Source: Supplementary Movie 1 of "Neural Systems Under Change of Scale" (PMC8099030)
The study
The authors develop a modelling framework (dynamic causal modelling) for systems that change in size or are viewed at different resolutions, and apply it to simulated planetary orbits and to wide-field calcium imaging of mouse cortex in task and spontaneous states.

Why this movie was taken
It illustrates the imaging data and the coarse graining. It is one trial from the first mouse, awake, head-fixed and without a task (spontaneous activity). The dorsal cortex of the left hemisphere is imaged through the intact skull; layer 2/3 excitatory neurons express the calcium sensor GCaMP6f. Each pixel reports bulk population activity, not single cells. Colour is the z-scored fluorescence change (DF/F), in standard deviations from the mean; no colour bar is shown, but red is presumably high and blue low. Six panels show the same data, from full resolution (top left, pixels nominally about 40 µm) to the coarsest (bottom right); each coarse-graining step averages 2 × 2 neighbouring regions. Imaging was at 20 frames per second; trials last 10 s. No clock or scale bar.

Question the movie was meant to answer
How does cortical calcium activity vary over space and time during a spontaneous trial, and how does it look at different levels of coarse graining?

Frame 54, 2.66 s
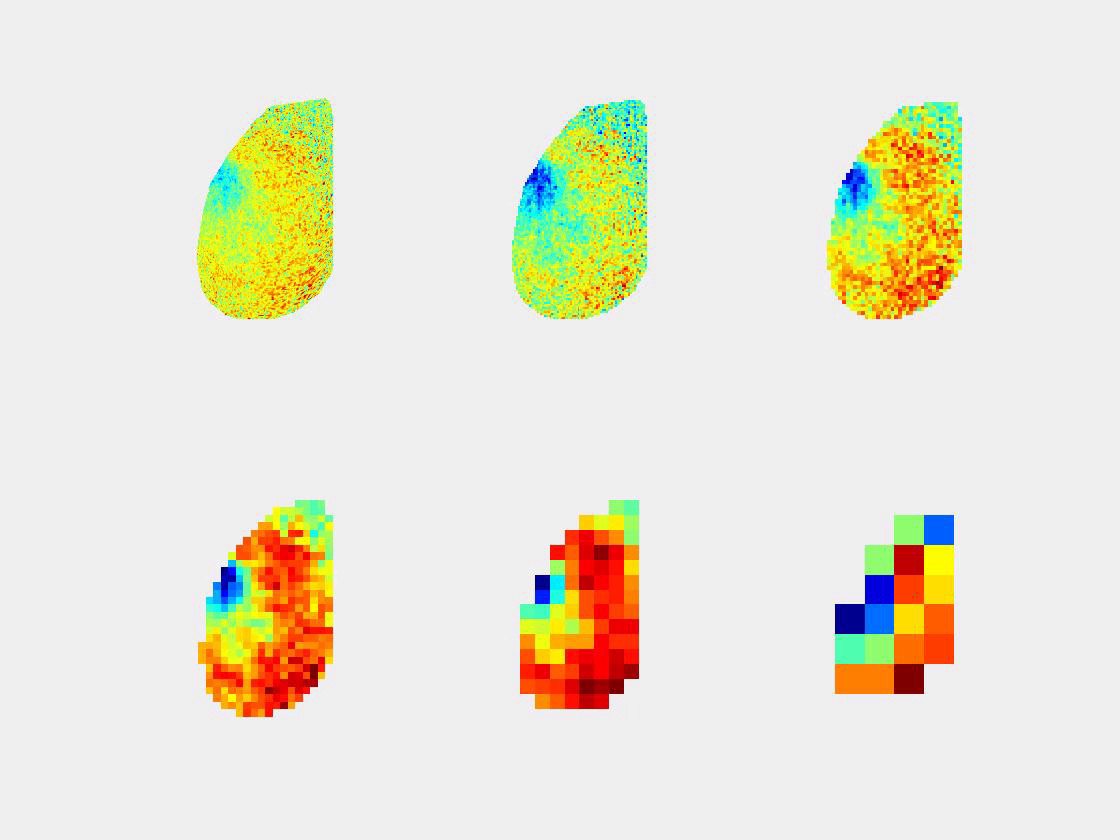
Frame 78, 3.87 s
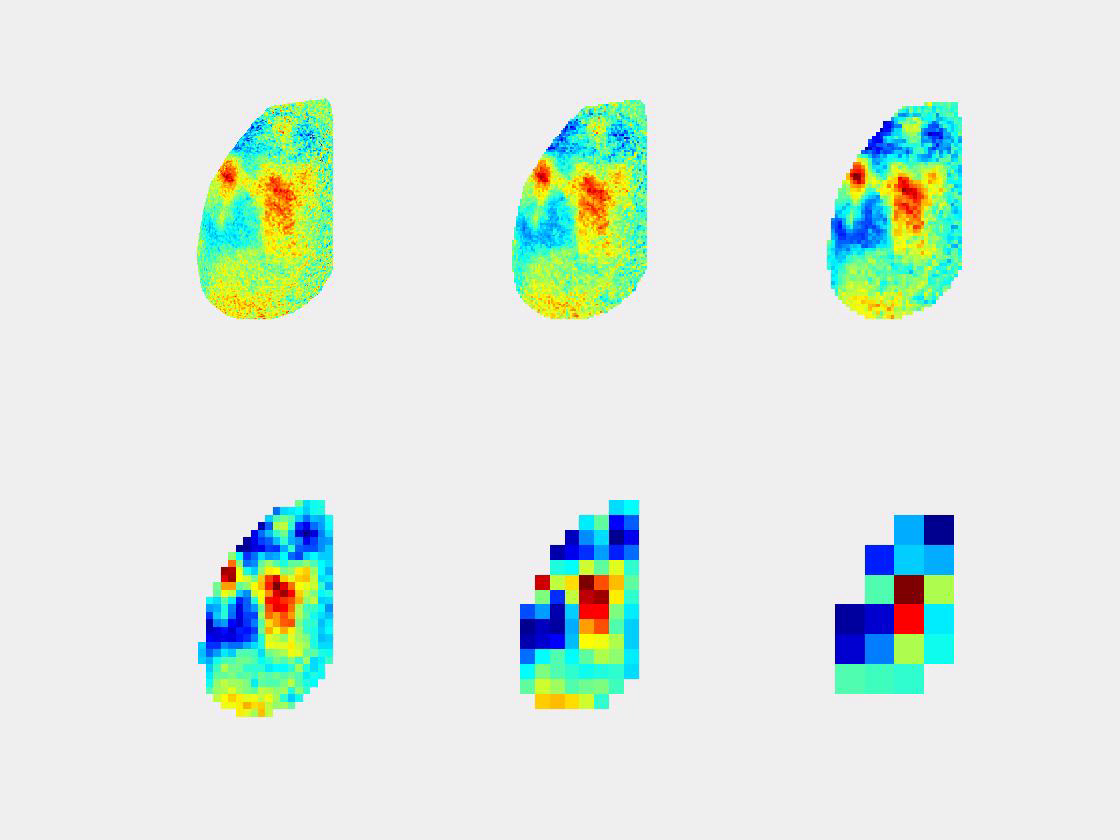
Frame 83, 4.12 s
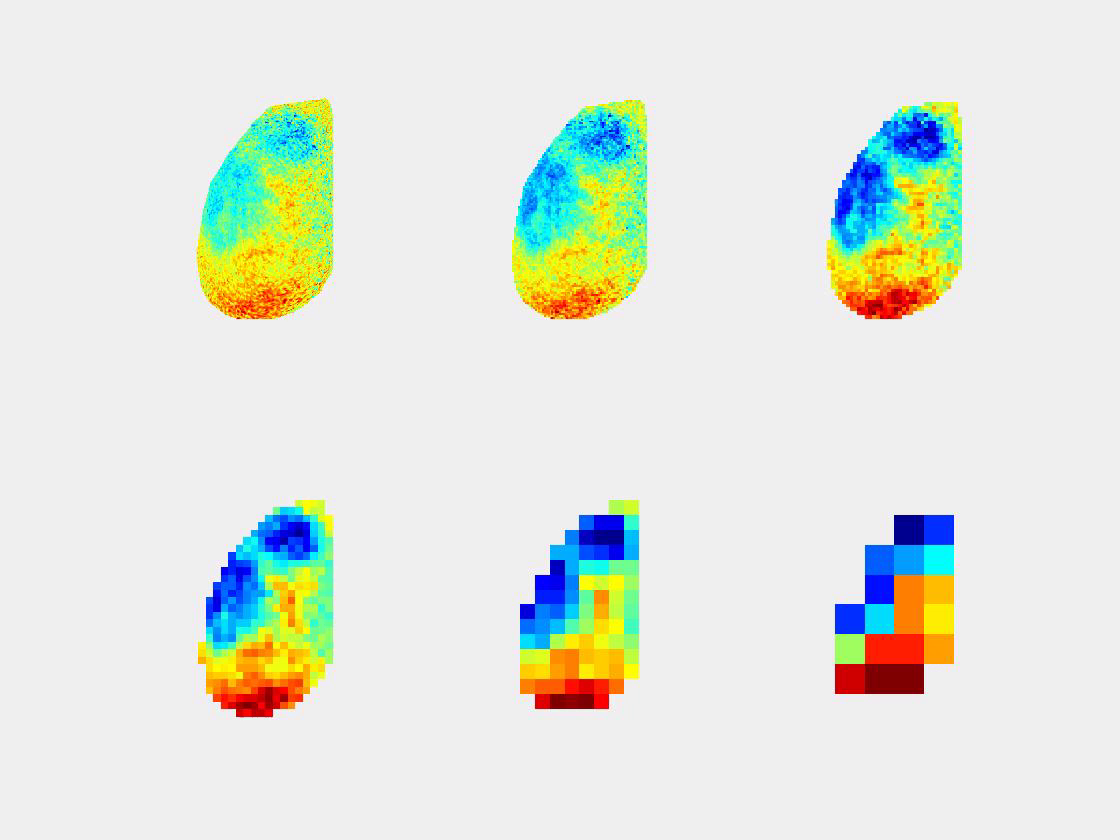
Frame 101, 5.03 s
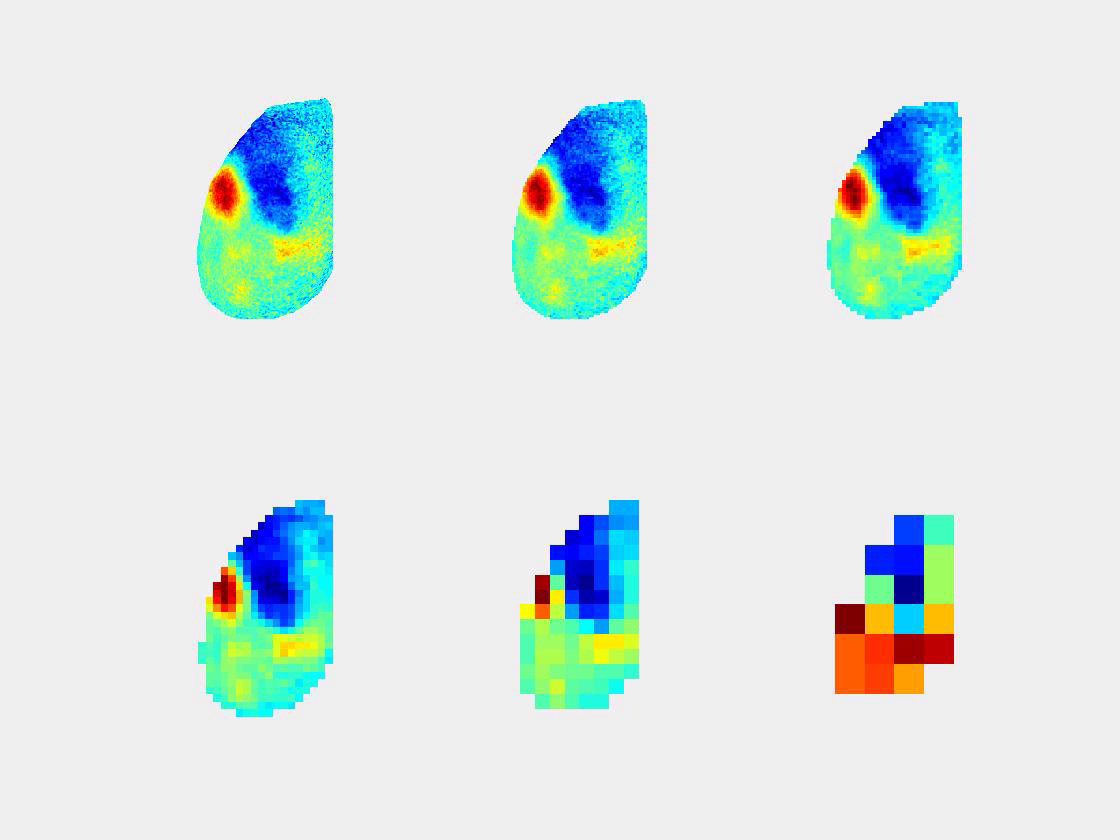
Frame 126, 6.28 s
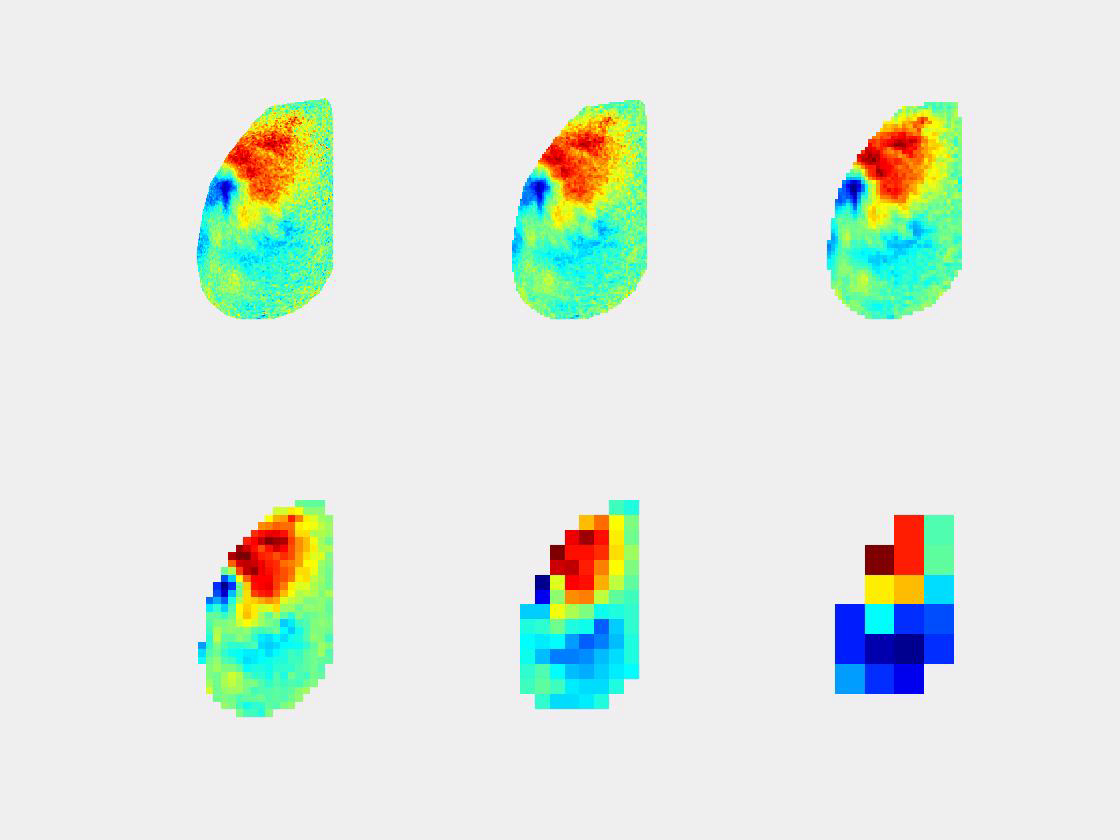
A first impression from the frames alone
Activity steps around a central low: posterior to lateral to frontal, about half a turn in 1.7 s. Frames show the high at the rear margin (4.12 s), posterior with a lateral bias (4.52 s), posterolateral plus lateral (4.82 s), lateral (5.03 s), lateral frontal (5.43 s) and frontal (5.68 s), while a compact central low lasts from about 4.3 to 5.2 s. The notes treat these as three separate events, but their order fits one slow circulation about a suppressed centre. Rotating waves around sensorimotor cortex are known from other wide-field work but are usually described as faster. Inference: the steps could be a slow rotation, sequential recruitment of visual, somatosensory and motor areas around a movement, or unrelated events that happen to line up. The posterior part overlaps a rim signal that may be motion or blood.

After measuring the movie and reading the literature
No slow rotation: activity rises on both sides
In one ten-second recording of a resting mouse's cortex, what looked like activity slowly circling a quiet centre is better read as separate areas switching on in turn on both the outer and the midline side, just before the front and the quiet area itself brightened; this was seen once.

The first reader saw activity step from the rear of the cortex to its side and then its front around a quiet centre, and suggested a slow half-turn. The pieces are real: the frame maximum is posterior in frames 81-85 and 88-97, lateral in 98-106 and frontal from 108, with a central low at about 84-104. But this is one event in one trial, and of seven lateral-focus events in that trial only one has the sequence. No other trial, movement trace or haemodynamic control was available.

The rotation is not supported. The order breaks: the frontal margin is high at 80-81, low at 84, and holds the maximum at 86-87, before the lateral step. The lateral focus switches on in place between 97 and 98 rather than travelling there. While it is active the opposite, posteromedial side rises too, peaking at 102-103, and a medial strip turns on towards the front. The low swings from about -10 to +9 noise units, so there is no persisting core. A template for the proposed turn scores 0.31 against 0.25 for no rotation, with surrogate p=0.61; a planted rotation scores 0.66. Phase winding is unstable in the window and common elsewhere.

I then tested the two-sided alternative. It scores 0.77 at this event, the best in the movie, against 0.41 for a one-way order, and surrogates reach it in 0.2% of runs. Two limits: I drew the template after seeing the event, and 0.41 is itself the best one-way score in the movie. I had described a ring closing on the low; it is complete for only three of five centre positions, so I withdraw 'closed ring' and keep 'both sides'.

The posterior stage needs caution. The coarse panels are stretched to the full colour range in every frame, despite the stated fixed scale, so a region can look high because others fell. I could not recover absolute levels. Much of the rim changes together and the posterior patch follows it at r=0.61; yet the high extends 40-50 pixels inward. Motion, blood or scaling remains possible, at about one half.

My reading, at 0.7 for this event, is stepwise recruitment of lateral, posteromedial, then frontal and central cortex. What is seen is the order; area names and a link to movement are inference. The nearest paper I opened reports a somatosensory-to-frontal sequence with a transient orofacial low, evoked by whisker touch. Spreading spontaneous activity is well described. What remains new is one unreplicated spontaneous example with a medial side. The source paper plots no sequence.

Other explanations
1. Slow rotation about a suppressed core. For: posterior, lateral and frontal maxima occur in that order if frames 86-87 are skipped; a faster one-way order has its movie-best score here, 0.41. Against: frontal maximum at 86-87, activity on both sides, core reversal, template p=0.61, unstable winding, with planted rotations found. Probability 0.05.

2. The posterior and edge stage is motion, blood or display scaling, followed by a genuine later event. For: rim minus interior is positive in most sectors at 84-98 and negative in nearly all at 105-116; non-frontal rim sectors correlate 0.49 to 0.94; the posterior patch correlates 0.61 with the rim. 'High' may mean 'not suppressed', since levels are unrecoverable. Against: the posterior high extends 40-50 px inward and frontal rim sectors vary separately. Untested further. Probability that edge or display effects dominate that stage: 0.5 (compatible with the best explanation).

3. Unrelated local events that line up. For: 1 of 7 lateral events only. Against: the rises fall within half a second, and surrogates rarely match the order, though that test is post hoc. Probability 0.2.

4. Decoding or file artefact. Against: no repeated frames; the sequence is seen in a separately drawn coarser panel. Probability 0.02.

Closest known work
Nearest: PMC8285666 (opened by keyword). Whisker-evoked activity goes wS1, wS2, wM1, wM2, ALM, while orofacial sensorimotor cortex is transiently reduced, followed by a widespread rise in motor, parietal and limb/trunk areas. Same: somatosensory-to-frontal order with a low that precedes a broad rise. Different: evoked, trained mice, many trials. Left as new here: only a single spontaneous example with a medial as well as a lateral side, unreplicated.

PMC8385384 (opened by keyword): spontaneous wide-field activity with travelling fronts, some towards frontal cortex. Same kind; no two-sided rise about a low in the passages read.

PMC5328594 (opened by keyword): repertoire of spontaneous mesoscale motifs in awake and anaesthetised mice; not this order.

PMC13738511 / PMC13746218 (opened, only abstract-length text): rotational mode in resting mouse cortex-wide calcium imaging, from dimensionality reduction; whether it is a physical turn on the cortex is not stated.

PMC13544912 (opened by keyword): model; it cites Ye et al. 2023 on travelling spiral waves, which I did not find or read. PMC13547507 (opened by keyword): algorithm for several simultaneous waves.

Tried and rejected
- Absolute z-score recovery: poor fit (loss 2.5), weak in simulation (r=0.38 for scale, 0.78 for global level); discarded.
- Net turn of the vector angle: depends on ring choice.
- Winding number: non-zero in most of the movie, so not specific.
- 'Closed ring': found for 3 of 5 centres, absent for 2; dropped as a claim.
- Two-sided template: planted event raised the score from -0.47 to only 0.57, so the method detects it but with modest strength.
- Half-rise times for posteromedial, retrosplenial and mid-medial points below frame 97 are unreliable because the minimum falls in earlier activity.
- All ten literature searches were used; the best-known spiral-wave paper was not returned, so absence from print is not claimed.

